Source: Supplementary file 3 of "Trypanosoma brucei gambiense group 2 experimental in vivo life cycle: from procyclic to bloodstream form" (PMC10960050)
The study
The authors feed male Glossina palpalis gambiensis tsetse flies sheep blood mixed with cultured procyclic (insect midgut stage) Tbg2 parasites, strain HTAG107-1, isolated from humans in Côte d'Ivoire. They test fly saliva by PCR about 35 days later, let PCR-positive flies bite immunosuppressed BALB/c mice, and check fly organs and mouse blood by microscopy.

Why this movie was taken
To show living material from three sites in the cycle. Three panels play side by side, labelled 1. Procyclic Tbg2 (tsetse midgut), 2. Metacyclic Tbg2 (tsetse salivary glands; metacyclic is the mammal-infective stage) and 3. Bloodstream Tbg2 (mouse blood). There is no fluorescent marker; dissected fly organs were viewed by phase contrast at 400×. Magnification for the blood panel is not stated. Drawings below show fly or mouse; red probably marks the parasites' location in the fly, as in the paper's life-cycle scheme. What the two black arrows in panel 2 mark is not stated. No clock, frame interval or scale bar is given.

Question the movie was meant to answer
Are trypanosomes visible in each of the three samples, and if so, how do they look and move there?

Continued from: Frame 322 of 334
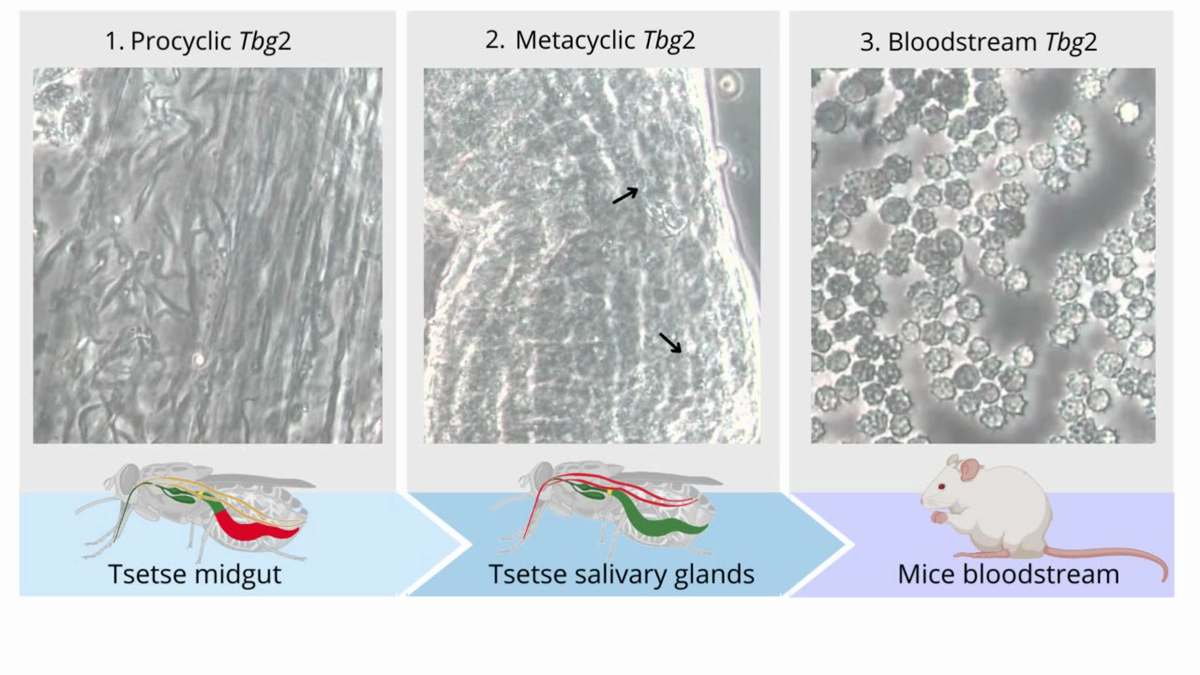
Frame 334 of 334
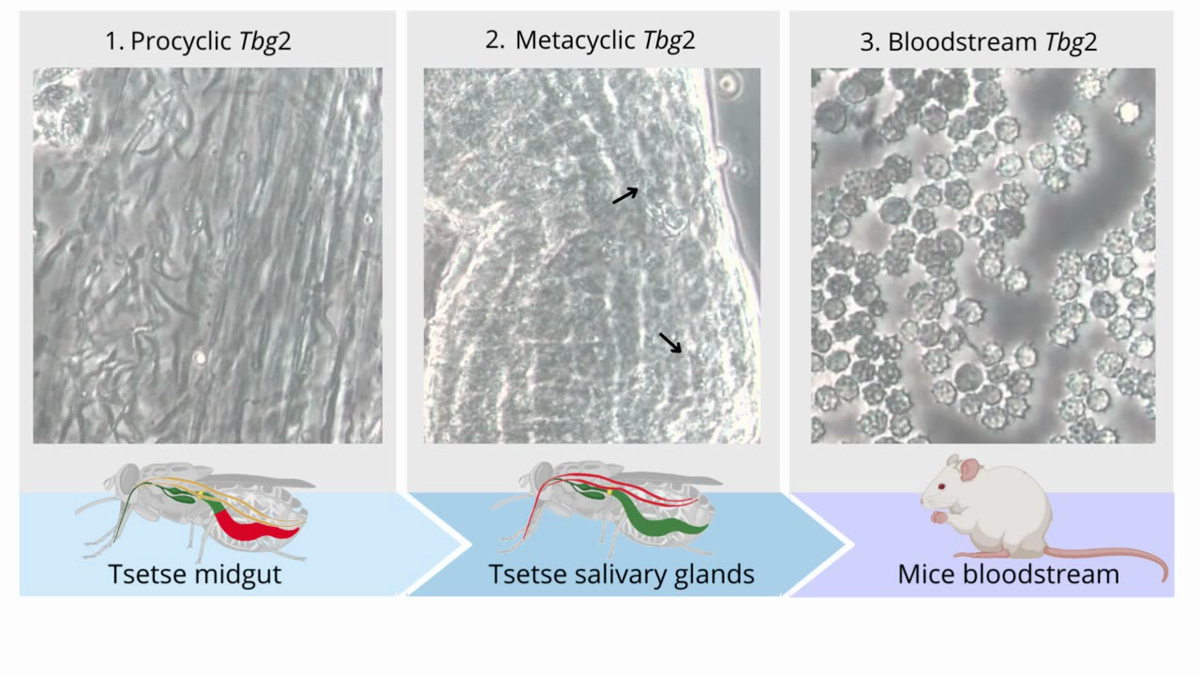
The midgut procyclics end the movie still beating, in a replay of the sequence in the note for frame 133. A pale outline bows among the outer strands, with a dark, forked detail forming beside it late on. In the tangle, the long arm toward the granule holds its direction while its neighbours re-bend. The upper cluster opens into a loop and then crosses into a bright-edged knot, while the inner strands stay fixed.

In the blood, the trypanosome swims on. The last of it vanishes from its old site by frame 325, and at once a slender body emerges below the displaced red cell and pushes the next cell aside by more than half its width. It ends as a thin curve spanning the space between red cells there. The timing and the shoved cells make this very probably the same parasite passing under its neighbour, a shift of roughly three red-cell widths.

Overall, the movie shows vigorous procyclic bending with little proven travel, and one live bloodstream trypanosome that beats in place, explores a channel and finally moves off between red cells it displaces. In the gland, movement is confined to small patches, notably beside both arrows, which probably hold parasites, but no metacyclic can be outlined.

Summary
*T. b. gambiense* group 2 swims with a flagellum attached along its body, and here it is shown in three habitats: tsetse midgut, salivary gland and mouse blood. With no clock, times are frame numbers.

In the midgut, many procyclics bend, cross and re-form tangles from frame 1 to 204. The inner strands beside them, probably gut muscle or wall, stay nearly fixed, while bending bodies also work among the outer strands. The cells beat strongly and tilt through focus, but little net travel is proven, probably because they are crowded or snagged. At frame 205 this clip restarts from its first image, so the rest is a replay.

In the blood, one trypanosome is in view almost throughout. It beats at the edge of a plasma gap until about 230, threads up a channel between red cells by 259–297, comes back by 304, and finally moves down beneath neighbouring cells, very probably emerging below them from 325. It pushes the red cells it touches; distant ones do not move.

The salivary gland drifts in focus at first and then settles, leaving movement confined to small patches, notably beside both arrows. This clip shifts at 163 and restarts at 175.

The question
The movie answers this well for two sites and partly for the third. Procyclics are clearly visible and alive in the midgut: slender, wavy, tapering bodies bend against stationary host tissue, as in frames 1, 97 and 187 and the intervals between them. They mostly writhe in place.

A bloodstream trypanosome is clearly visible and motile: a thin, wavy, tapering body three to four red-cell widths long, present from frame 1 and clearest around 133, 165 and 204. It first beats with little travel, then moves between red cells and displaces them.

Metacyclics cannot be outlined individually. Between about frames 73 and 160, however, patches at both arrow tips change roughly four to ten times as much as quiet gland tissue, which drift or focus cannot explain. They probably hold moving parasites, but their shape and stage are not resolved.

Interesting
1. Midgut procyclics bend hard but keep to the same clusters (frames 1–204). They could be caught on tissue or each other, or held at one end. A bright granule beside them creeps by roughly two of its own widths while host tissue stays put, perhaps nudged by them. I am confident of the limited travel, but unsure of the cause. Tracking fluorescently labelled flagella in intact and freshly teased midguts, in three dimensions, would separate these.

2. The bloodstream trypanosome stays at one plasma edge for over 200 frames, then advances, retreats and leaves. It could be loosely wedged and work free, or be switching its beat direction; in other work, tight obstacles make trypanosomes reverse (PMC3499580). I am confident of the movement, but not of the cause. High-speed imaging with a labelled flagellar tip, in diluted and undiluted blood, would show which end leads.

3. Movement in the gland is patchy (frames 73–160). Clusters of attached epimastigotes, free metacyclics in the duct space, or jostled host granules could each produce it; parasites are likeliest because the patches coincide with the arrows. Comparing uninfected glands, and labelling metacyclic surface coat, would test this.

